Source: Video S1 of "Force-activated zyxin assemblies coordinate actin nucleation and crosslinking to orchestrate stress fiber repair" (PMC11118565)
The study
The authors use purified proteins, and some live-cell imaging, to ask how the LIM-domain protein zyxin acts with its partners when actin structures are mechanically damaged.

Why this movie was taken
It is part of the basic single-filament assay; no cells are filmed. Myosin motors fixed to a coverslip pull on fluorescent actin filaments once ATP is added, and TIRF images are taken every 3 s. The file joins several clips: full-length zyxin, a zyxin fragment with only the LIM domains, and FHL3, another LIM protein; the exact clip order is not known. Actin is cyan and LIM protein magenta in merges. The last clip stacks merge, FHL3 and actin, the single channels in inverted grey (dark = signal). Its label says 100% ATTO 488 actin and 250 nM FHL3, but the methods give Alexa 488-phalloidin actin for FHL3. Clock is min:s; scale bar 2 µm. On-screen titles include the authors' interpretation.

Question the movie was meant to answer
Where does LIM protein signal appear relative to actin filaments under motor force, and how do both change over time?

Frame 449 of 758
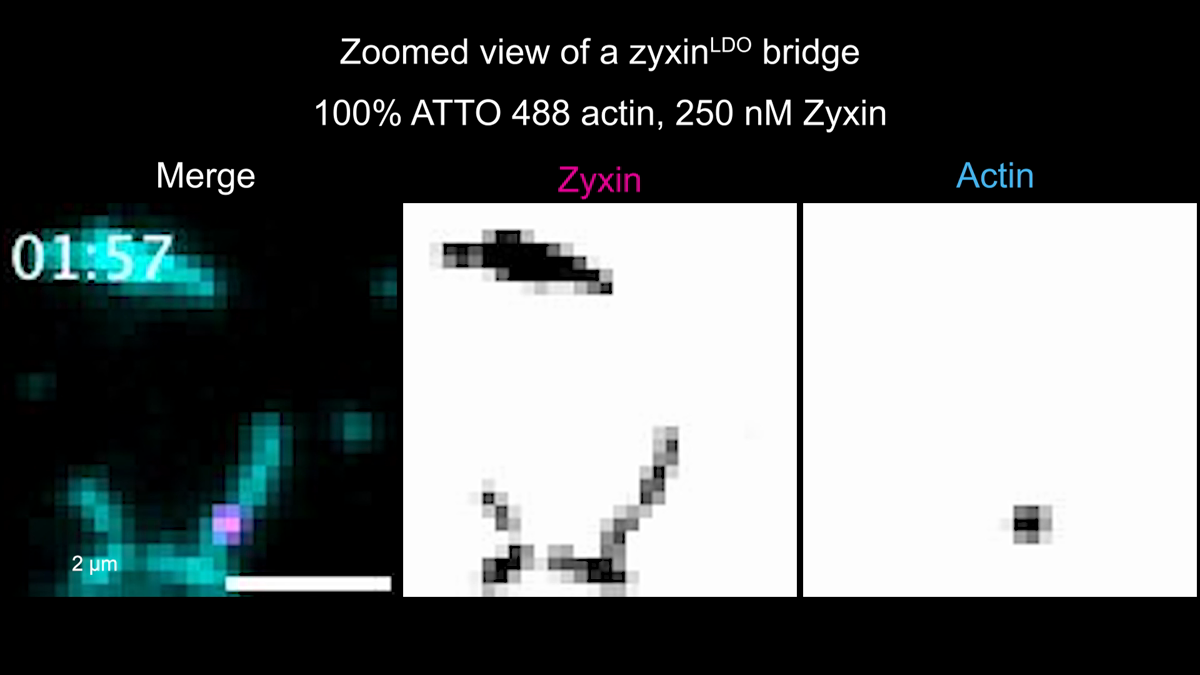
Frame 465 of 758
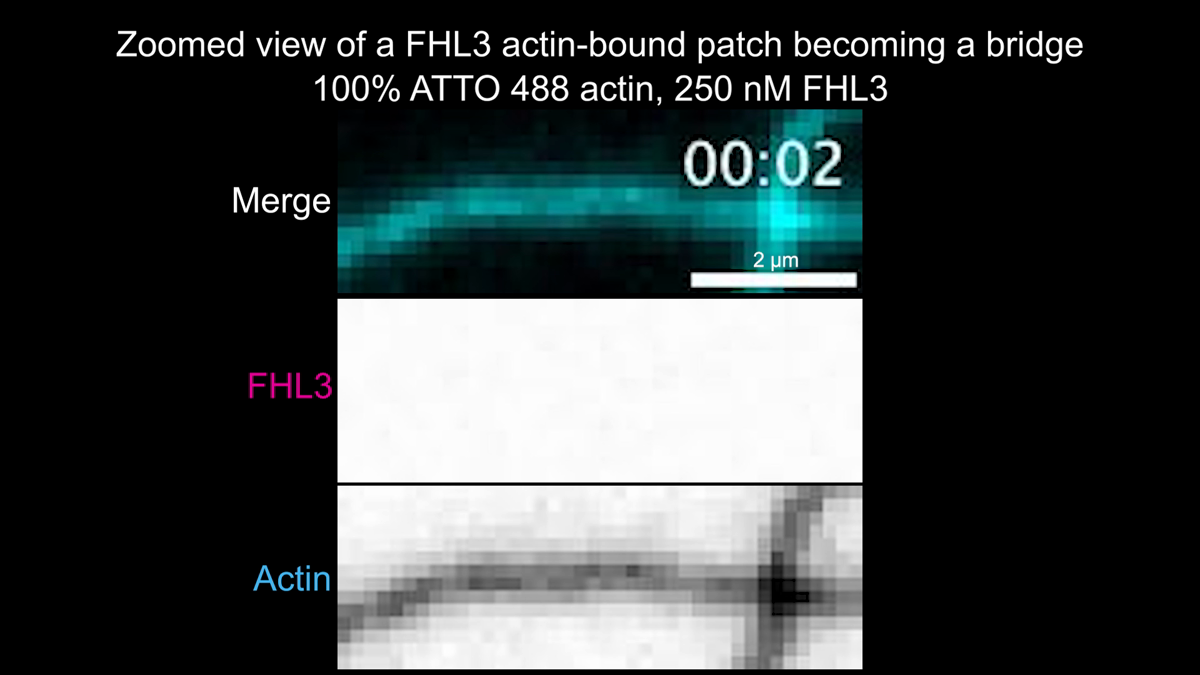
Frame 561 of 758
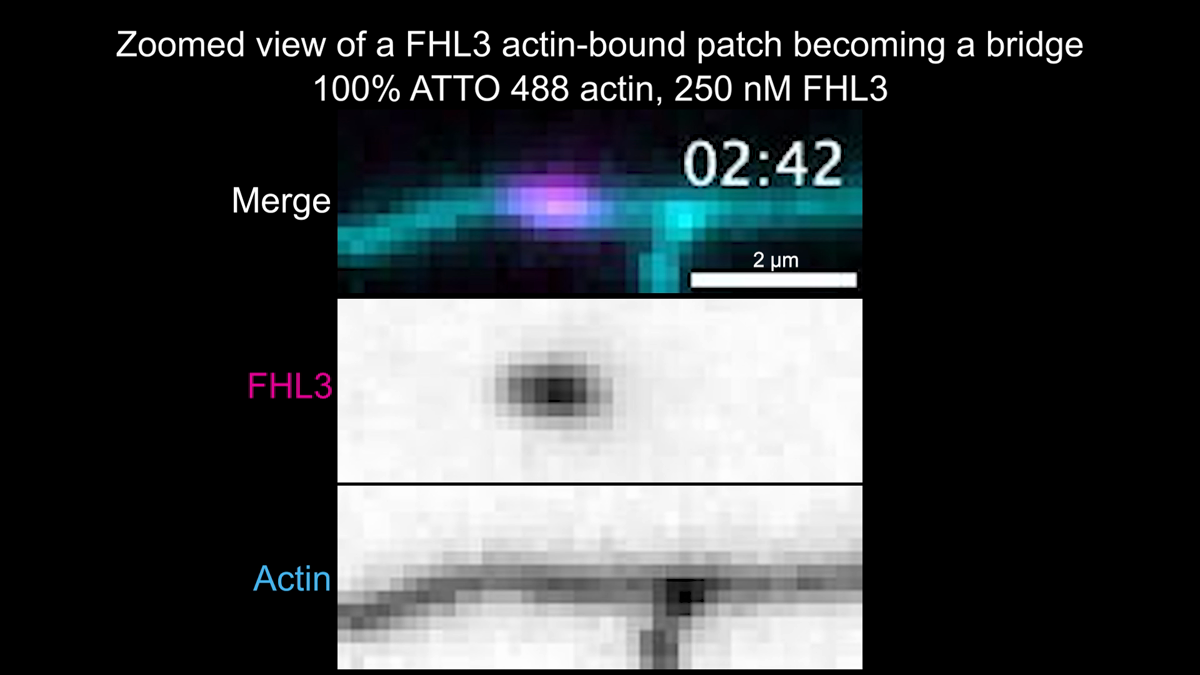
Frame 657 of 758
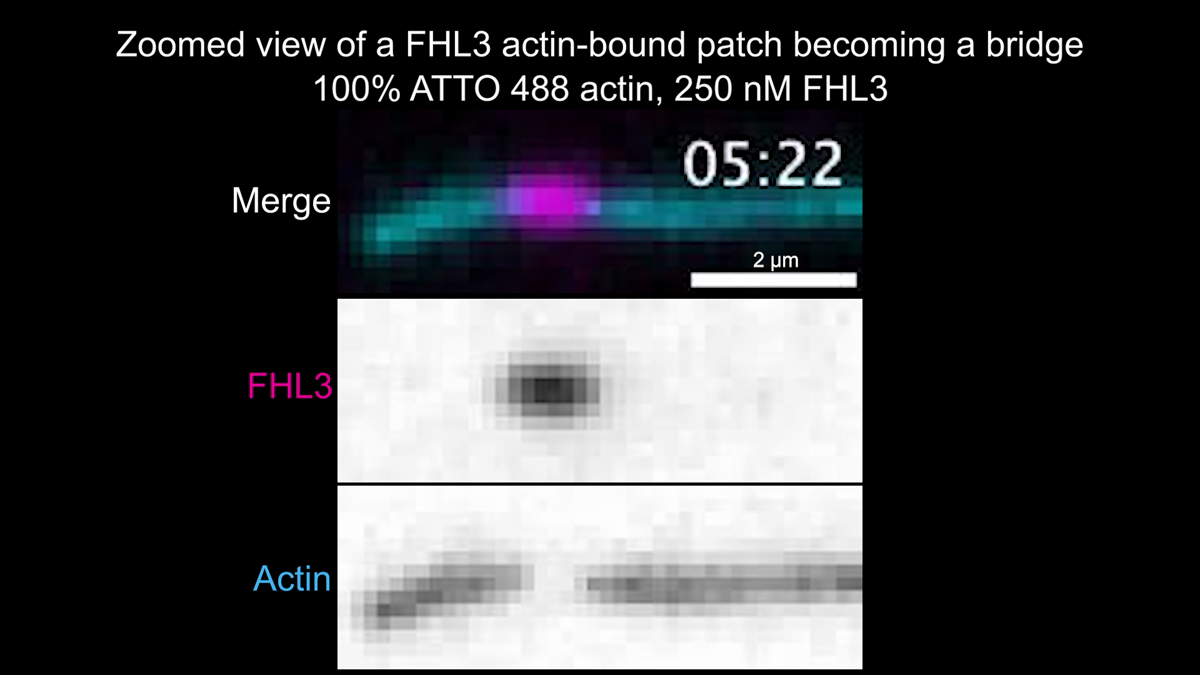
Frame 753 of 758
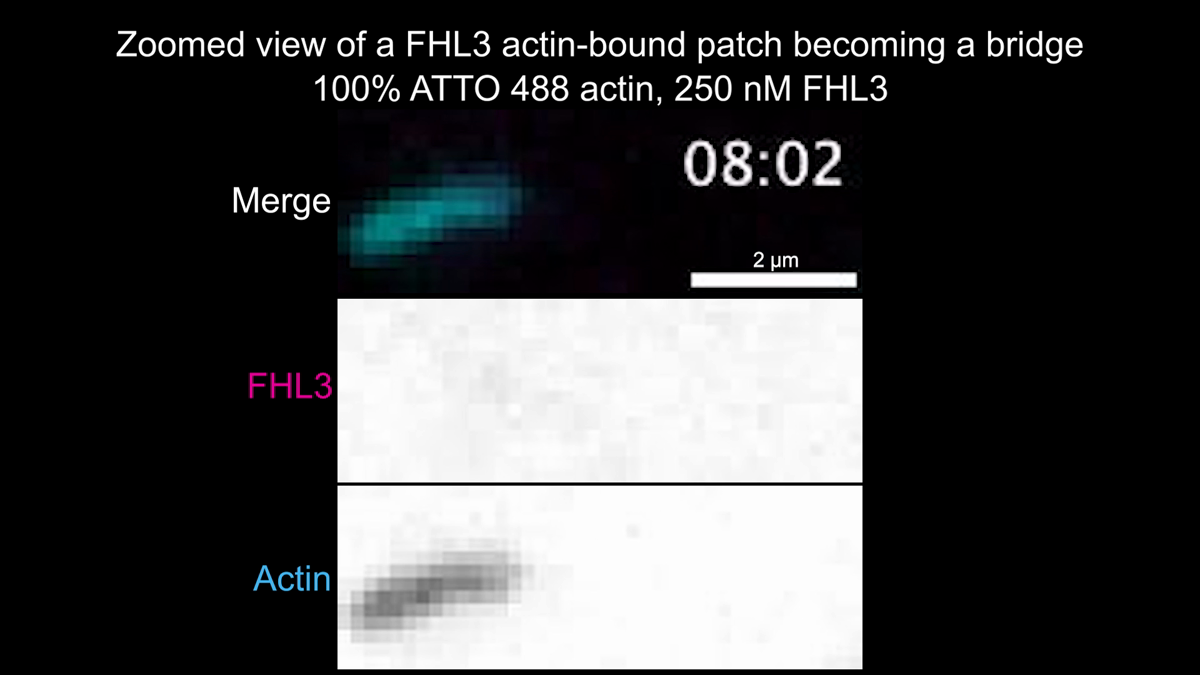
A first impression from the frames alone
FHL3 marks the future break site about 4 min ahead, then the same patch becomes the bridge. Frames: FHL3 gathers on visibly continuous actin from 00:22, reaches its plateau by about 00:32, and actin parts directly under it at 04:18-04:24. The patch hardly changes in size or density at the break. Established: LIM domains of FHL and zyxin family proteins prefer strained actin. Inference: FHL3 senses a long-lived pre-failure state, such as one broken filament in a bundle, a cracked lattice or a stretch held taut between opposing motors, and the resolved break adds few new binding sites. FHL3 could instead prolong the life of that state or weaken the actin.

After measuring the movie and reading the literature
One FHL3 patch came before one actin break
In the single FHL3 clip shown (1 event of 1), a spot of FHL3 sat for about four minutes on an actin strand of normal brightness before the strand parted under it and the spot stayed as a tether; the authors already title this event, and whether such spots forecast breaks is untested for FHL3.

What the forecast claim needs could not be tested: how often FHL3 patches end in a break, how many breaks fall under earlier patches, and what happens without FHL3. Only one FHL3 clip was seen, chosen by the authors, and no calls remain.

Within that clip (1 event of 1) the sequence is real. FHL3 appears at 00:18-00:22 on a continuous strand, overshoots near 00:42 and then holds roughly steady. Actin beneath stays as bright as its flanks for almost four minutes, without visible thinning. From 04:18 it parts inside the patch and reaches background by 04:28. FHL3 dips by up to 15%, within its earlier scatter. The ends stay put until FHL3 disappears near 06:58, and the right fragment then glides away.

The cause is not seen. A strand held taut between motors is the simplest reading, but tension, lattice damage and filament number are all unmeasured. The intensity record disfavours a bundle in which one filament had already opened; an unresolved crack stays possible. Two observations complicate the picture. During opening, actin collects as a bright knob on the right end, so a segment folded back or slid away. In the same seconds another filament sweeps the left side, where the filament's end recedes at a point without FHL3.

Evidence from zyxin does not support a general forecast. In its close-up, faint zyxin appears at 00:45, actin is falling by 00:51, and strong zyxin comes at 01:00. In the overview, actin at 52 patch onsets was lost less often than at 975 controls (50% against 64% at 60 s), but the controls were less stable beforehand, so this is weak. In one of two S2 close-ups, zyxin left while actin remained by eye. The paper's 783 FHL3 actin-bound patches against 61 bridges suggest conversion is uncommon, although trajectories were split at class changes. On the other side, the zyxin-LDO patch was present before a gap appeared, judged by eye.

The source owns the event: the clip is titled as a patch becoming a bridge, and Fig. S1K probably plots it, with one boundary matching and the other up to 20 s late. I looked at Fig. 1 and Fig. S1; other figures were not opened. Nearest other opened work places LIM proteins at strain sites in cells or describes force-altered actin. Key earlier LIM-actin papers were unavailable. What is left as new is one measured lead time, not a demonstrated predictor.

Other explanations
1. A crack or gap too narrow to resolve was already there, FHL3 carried load, and it opened late (about 20%, included within the 65%). For: FHL3 nearly constant through the break. Against: nothing decisive; pixel about 0.16 µm.
2. A bundle in which one filament had already broken and opened (about 10%). Against: no stepwise actin loss before 04:18 and flanks drop only about 5% at the break (423 to 402, 504 to 479). For: filament number is uncalibrated.
3. An overlying short filament slid off an older gap (about 15%). For: actin roughly conserved while a bright knob moves right for about 10 s. Against: no excess intensity or seam beforehand; a folded end fits equally.
4. The break was caused by the filament sweeping past, and the patch location is coincidental (about 7%). For: timing, and the unmarked left end recedes as well. Against: the main gap opens inside the patch.
5. FHL3 stabilises or weakens actin: cannot tell, no FHL3-free control; not exclusive of the above.
6. Display artefact, bleaching or bleed-through (under 3%). Flanks change by about 16% or less over the clip, channels vary independently, and consecutive kept frames differ.

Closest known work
Nearest opened: PMC11118565 (the source). Same event, titled and probably plotted. Left as new: only the measured lead of about 240 s with undimmed actin and little change in FHL3, in one event.
PMC3749209 (opened, passages): zyxin and paxillin go to stress-fibre strain sites in cells, paxillin on average 14 s before zyxin; no single-filament lead before a break in the passages read.
PMC11343212 (opened, passages): myosin force makes superhelical F-actin that the authors associate with damage that could lead to rupture; a candidate pre-failure state, no LIM patch filmed before a break in those passages.
PMC12157626 (opened; search terms hit only the reference list): abstract reports Prickle2 LIM domains on stressed actin.
Not available: PMC7686152 (Sun 2020), PMC11480757 (Zsolnay 2024), PMC11867737 (published version of the source). PMC7568268 (Winkelman 2020) not tried. Priority over these cannot be judged.

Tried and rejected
First kymograph used a wrong ridge and was discarded; redone. Already opened bundle: not supported by intensity. Zyxin patch-predicts-loss test: no excess, in fact less loss, but biased as described; 56 of the 108 zyxin onsets in the first 5 min were not on actin above threshold and were excluded. Zyxin close-up: faint signal 00:45, actin falling 00:51, strong zyxin 01:00. Zyxin-LDO clip: patch present from the start with actin beneath looking thin but continuous, a gap later, and actin back beneath it around 01:18, by eye only; channel labels look swapped; onset unavailable.
Withdrawn from my first version: that S6 zyxin appears only with or after displacement (not measured), and that FHL3 changes by 10% or less at the break.

